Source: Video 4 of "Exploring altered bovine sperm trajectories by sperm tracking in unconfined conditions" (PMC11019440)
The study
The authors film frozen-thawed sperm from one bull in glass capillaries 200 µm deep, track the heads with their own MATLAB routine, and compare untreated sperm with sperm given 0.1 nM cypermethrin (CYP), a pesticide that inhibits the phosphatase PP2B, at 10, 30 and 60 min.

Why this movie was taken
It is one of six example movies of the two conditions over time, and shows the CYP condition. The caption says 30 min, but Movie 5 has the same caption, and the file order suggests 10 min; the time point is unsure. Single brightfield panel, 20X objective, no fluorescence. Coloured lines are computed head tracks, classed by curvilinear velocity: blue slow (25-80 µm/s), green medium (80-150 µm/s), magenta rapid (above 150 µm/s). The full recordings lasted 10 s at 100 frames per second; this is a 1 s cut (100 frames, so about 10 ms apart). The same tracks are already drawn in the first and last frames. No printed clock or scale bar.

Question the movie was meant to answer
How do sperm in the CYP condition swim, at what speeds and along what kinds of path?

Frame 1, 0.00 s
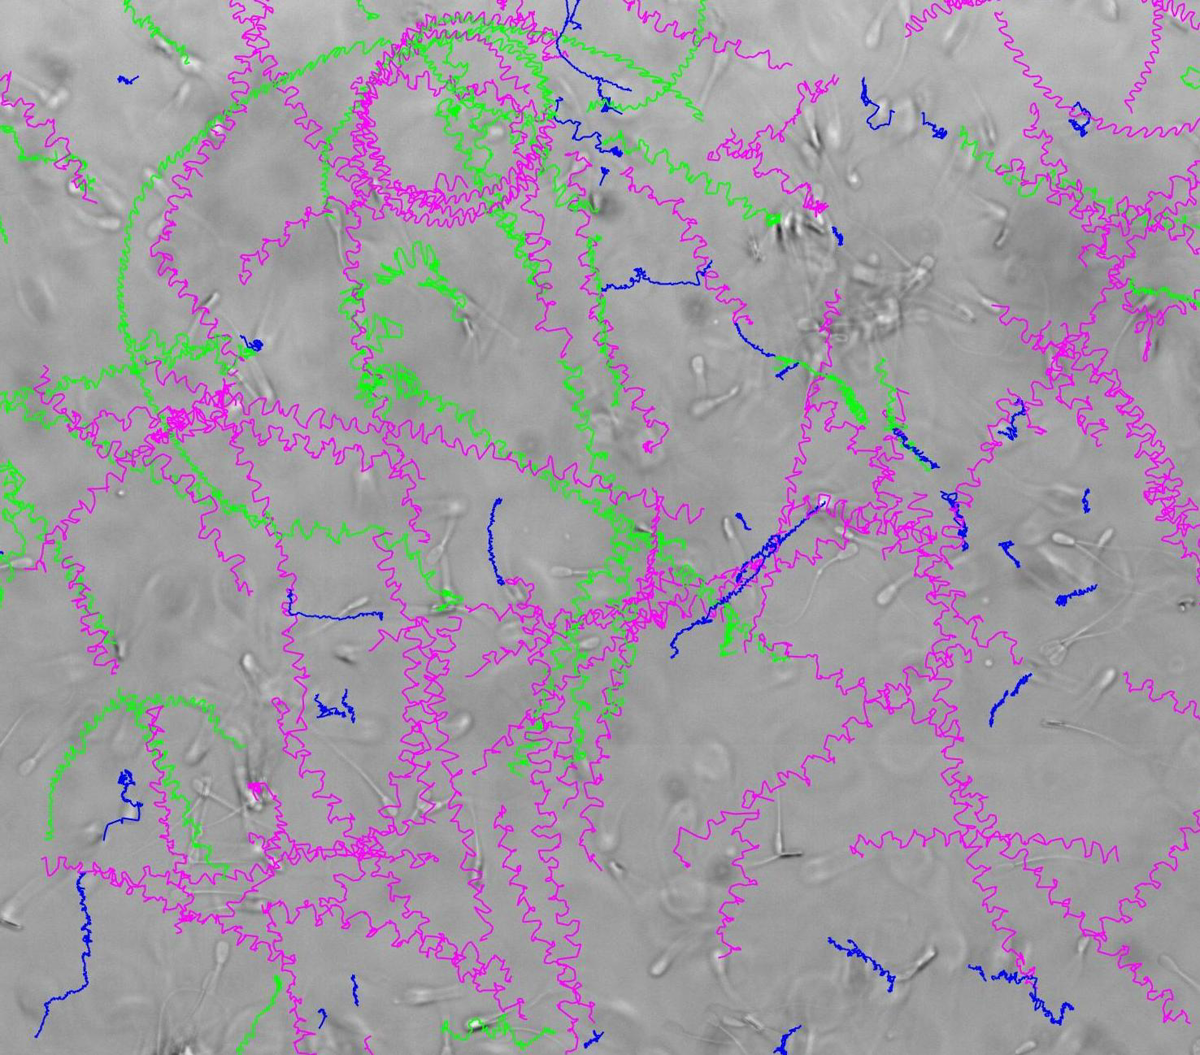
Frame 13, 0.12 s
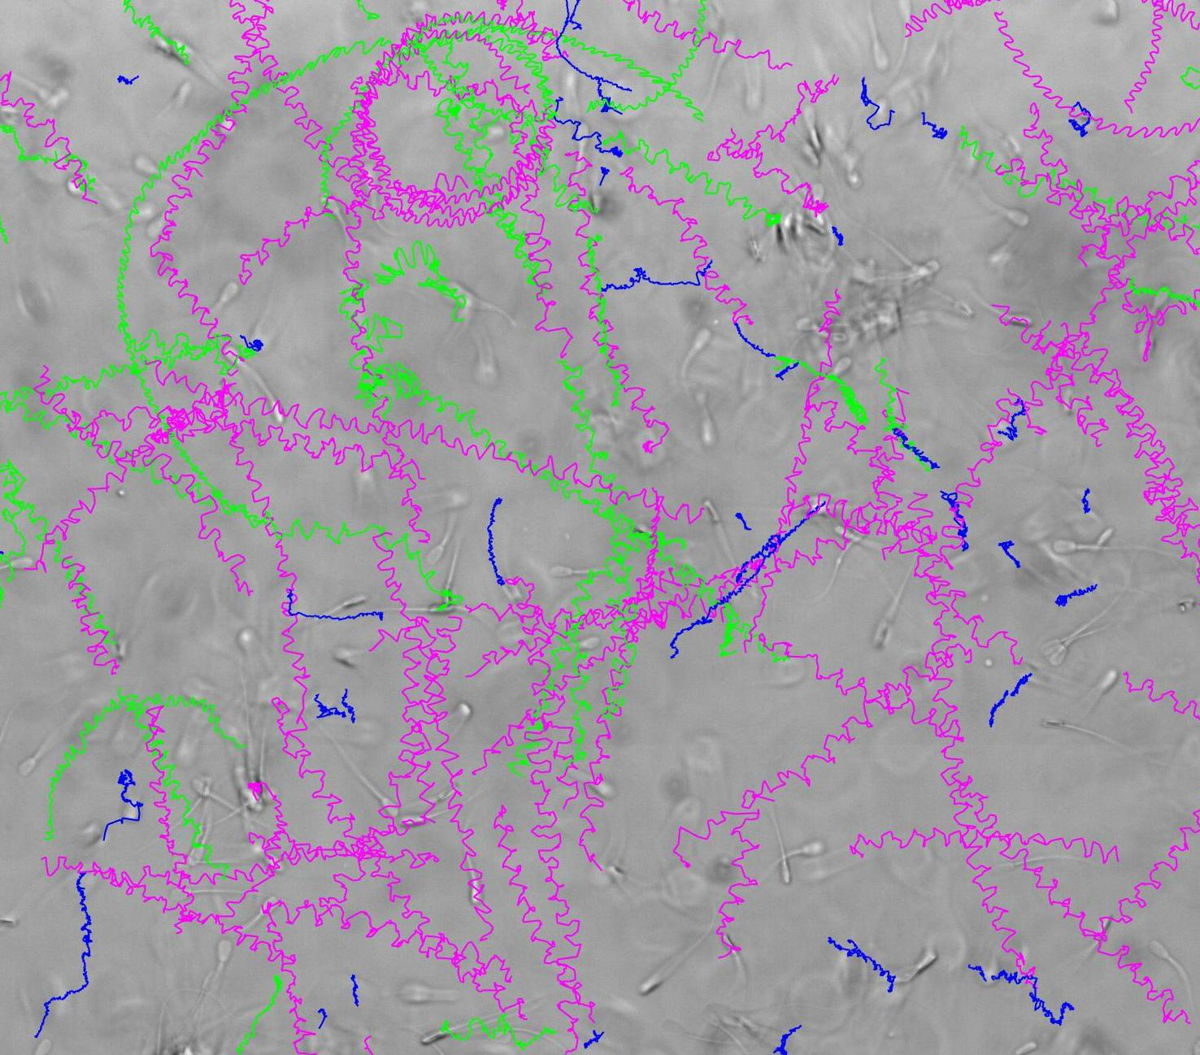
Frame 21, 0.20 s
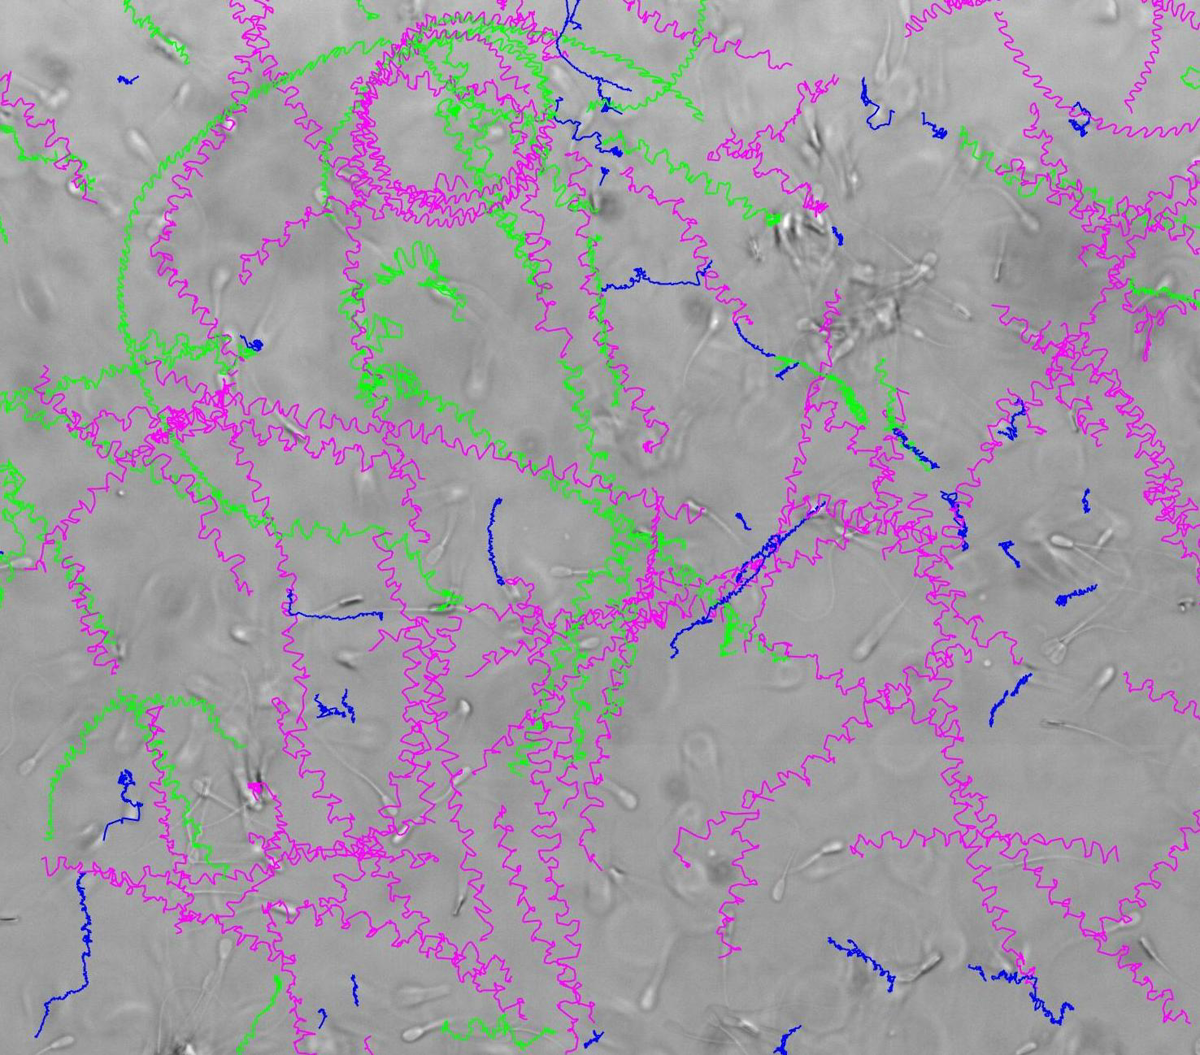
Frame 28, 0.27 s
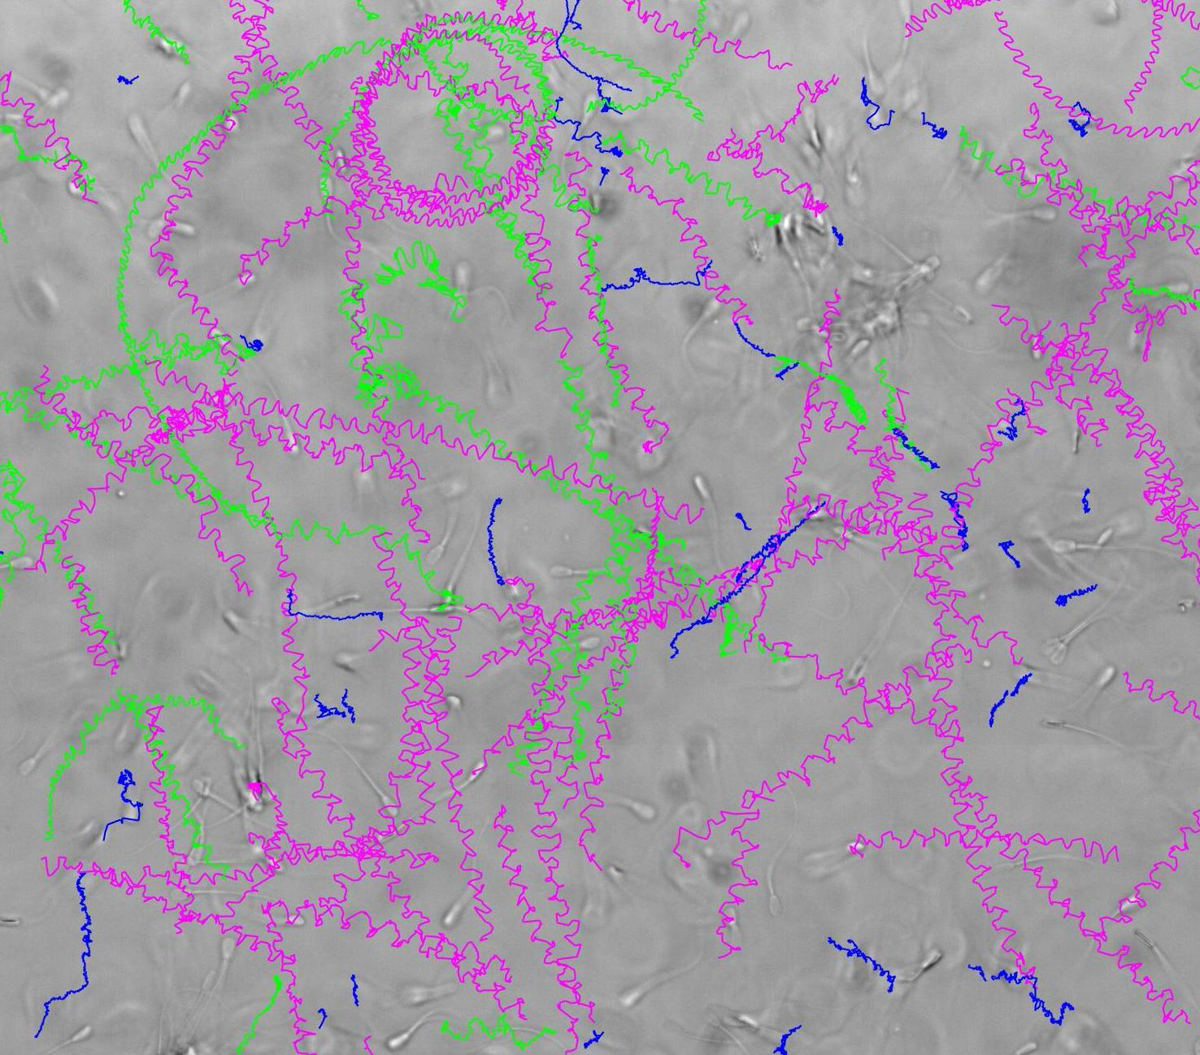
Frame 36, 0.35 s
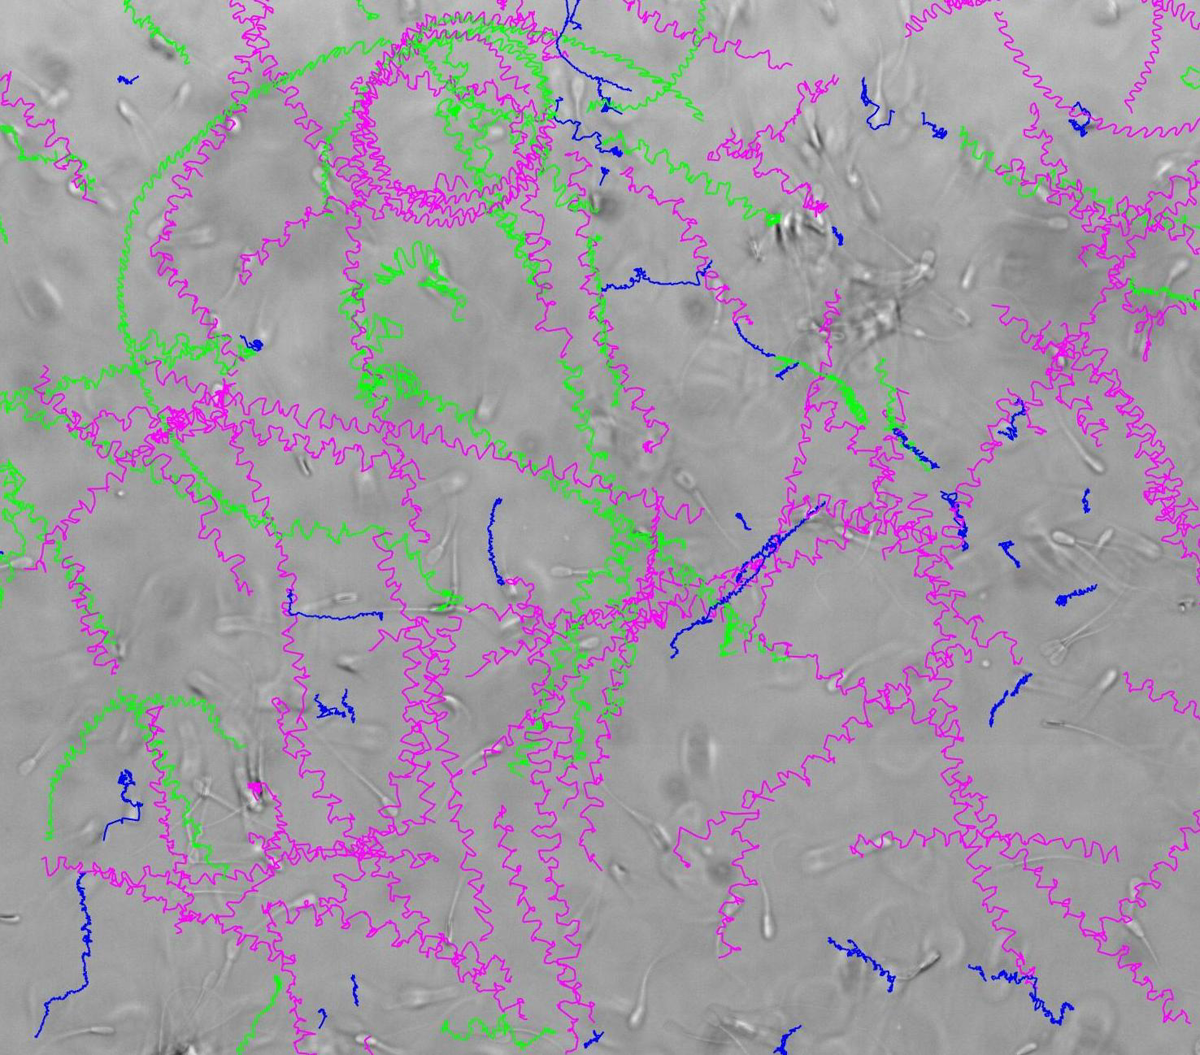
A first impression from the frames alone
The fastest swimmer followed by eye appears to have no track of its own. Seen in frames: this sperm stays recognisable for the whole second and advances steadily. Its early path crosses open fluid where no line is drawn. Later it runs alongside a rapid-class diagonal track, offset by a good part of a head length, then meets it near 0.83 s and ends on its other side. Inference: the detector missed a clear, progressive cell, probably because its head keeps losing contrast as it turns edge-on. If strongly turning cells are lost preferentially, the class proportions would be biased, and a treatment that changes rolling could look like a change in speed.

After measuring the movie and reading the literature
A fast sperm the tracking software missed
The fastest-advancing sperm in this clip swims in clear view for a full second with no line drawn for most of its path, and when it crosses another sperm that cell's line appears to jump onto it, which looks like an ordinary tracking error; untracked swimmers also occur in the untreated movies, and nothing measured here shows that sperm turning edge-on are lost selectively.

The observation is right, for one cell. The sperm below the clump is recognisable in all 100 frames and makes the fastest progress of 34 long swimmers, 253 px/s straight-line, about 82-106 µm/s (scale uncertain). Its path meets drawn lines no more than chance would (30%, p=0.66), while tracked neighbours follow theirs wiggle for wiggle. The overlay is therefore not simply shifted.

What needs saying first about the cause: the authors' point table was unavailable, their detector was not rerun, and only one crossing was examined.

At that crossing, a second sperm swims up along its own magenta line. At about frames 92-98 this line jumps sideways, meets our cell's head and continues in our cell's direction. That much is seen. That one drawn trajectory is a hybrid of two sperm, and that the diagonal line beside our cell's earlier path is the second sperm's later path, is inferred.

Tracks of followed cells run forward from the cut more than backward (18 tracks, p=0.0009), so the cut probably lies near the start of the recording. The paper discards tracks under 100 points, and our cell's piece before the hand-over has at most about 95. I put this at about 65%. Against it, the jump looks longer than the stated gap limit, and in the main movie the backward measure is near chance because lines are dense.

The reader's cause, loss at the edge-on phase, is a weakness the paper itself illustrates in Fig. 1E, but is not supported here. The cell's longest dim spell is 3 frames, within the 5-frame allowance. Between 22 tracked and 53 untracked cells, brightness, dim fraction, longest dim spell and speed do not differ. My brightness measure is only a stand-in for their detector. One result favours the wider idea of lost turning cells: more curved paths among untracked cells in the main movie (p=0.034, uncorrected). It is absent in the other files (p=1.0).

Untracked swimmers are common in these cuts: 22 of 34 here and 31 of 47 in the four other distinct files, untreated and treated. These counts hold for 1 s cuts and my tracker, and are not miss rates over ten seconds. A difference between conditions cannot be tested with one field each. The file for Movie 5 (CYP 30 min) also equals Movie 2 (CTRL 30 min) in all 100 frames.

Crossing errors and missed detections are well described in sperm tracking. This is an ordinary measurement limit and a caution about class percentages.

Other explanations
(a) Head lost at the edge-on phase (the reader's inference), about 20%. For: Fig. 1E and the text say detection fails at rim-on; the target is dim in 26% of frames. Against: its longest dim run is 3 frames, inside the 5-frame allowance. Between 22 tracked and 53 untracked cells, dim fraction (0.39 vs 0.31, p=0.30), longest dim run (5.5 vs 6.0, p=0.64) and brightness (p=0.93) do not differ after line-occlusion correction. My brightness proxy is not their detector, so this is not excluded.
(b) Steps too long for the linking limit, a possible contributor that may act together with the others. For: my own tracker with a 14 px limit broke this cell at frame 27. Against: 12% of its steps exceed 10 px and 5% exceed 13 px, within the range of tracked cells.
(c) Selective loss of fast cells: not supported, 147 tracked vs 161 px/s untracked, p=0.45.
(d) Shifted or wrong overlay: unlikely, as other cells match their lines wiggle for wiggle. A filter applied only for display: not excluded.
(e) Selective loss of curving paths: main movie 39.5 untracked vs 13.4 deg/s tracked, p=0.034 uncorrected, in favour of the reader's wider idea; other movies 15.4 vs 13.9, p=1.0; all 22.6 vs 13.8, p=0.14.
(f) The branch down-left belongs to a third cell arriving after the cut: not excluded, though it meets our cell's head and heading.

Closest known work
Nearest: PMC12912684 (opened, passages). Sperm crossing paths lead common trackers to misassign trajectories, and a poorly configured tracker (linking settings) is shown to affect kinematic values. Same kind of error; it uses phase contrast and other samples. What is left as new is only this instance in these movies and the counts.
PMC9546881 (opened, passages): scores missed detections and track mismatches of CASA algorithms on simulated and real semen; same error classes, different samples.
PMC5864867 and PMC12737012 (abstracts only): data association during collision and occlusion; identity fragmentation.
None was seen to examine this data set.

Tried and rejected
A tracker with tight links broke this cell at frame 27; not used as proof because my detector is not theirs. Coverage fell with contrast across main-movie cells (rho -0.54, p=0.0009), but tracked and untracked cells did not differ in brightness (main p=0.95, all p=0.93) once untracked cells were given the same artificial line occlusion, so I treat it as an overlay artefact. Coverage also rose with point-to-point speed (rho 0.35, p=0.043) and with long steps (rho 0.40, p=0.020), and side-to-side swing is larger in tracked cells (6.3 vs 5.0 px, p<0.001). These run against loss of fast or strongly swinging cells, but the lines may pull my centroid, so they are set aside. Counts depend on my limits (60 frames, 80 px net, coverage cut-offs 0.75 and 0.42) and were not all checked by hand; dense lines in the main movie allow chance matches. Tests are uncorrected for multiple comparison. CYP versus CTRL miss rates were not tested: one field each, different samples, a duplicated file.

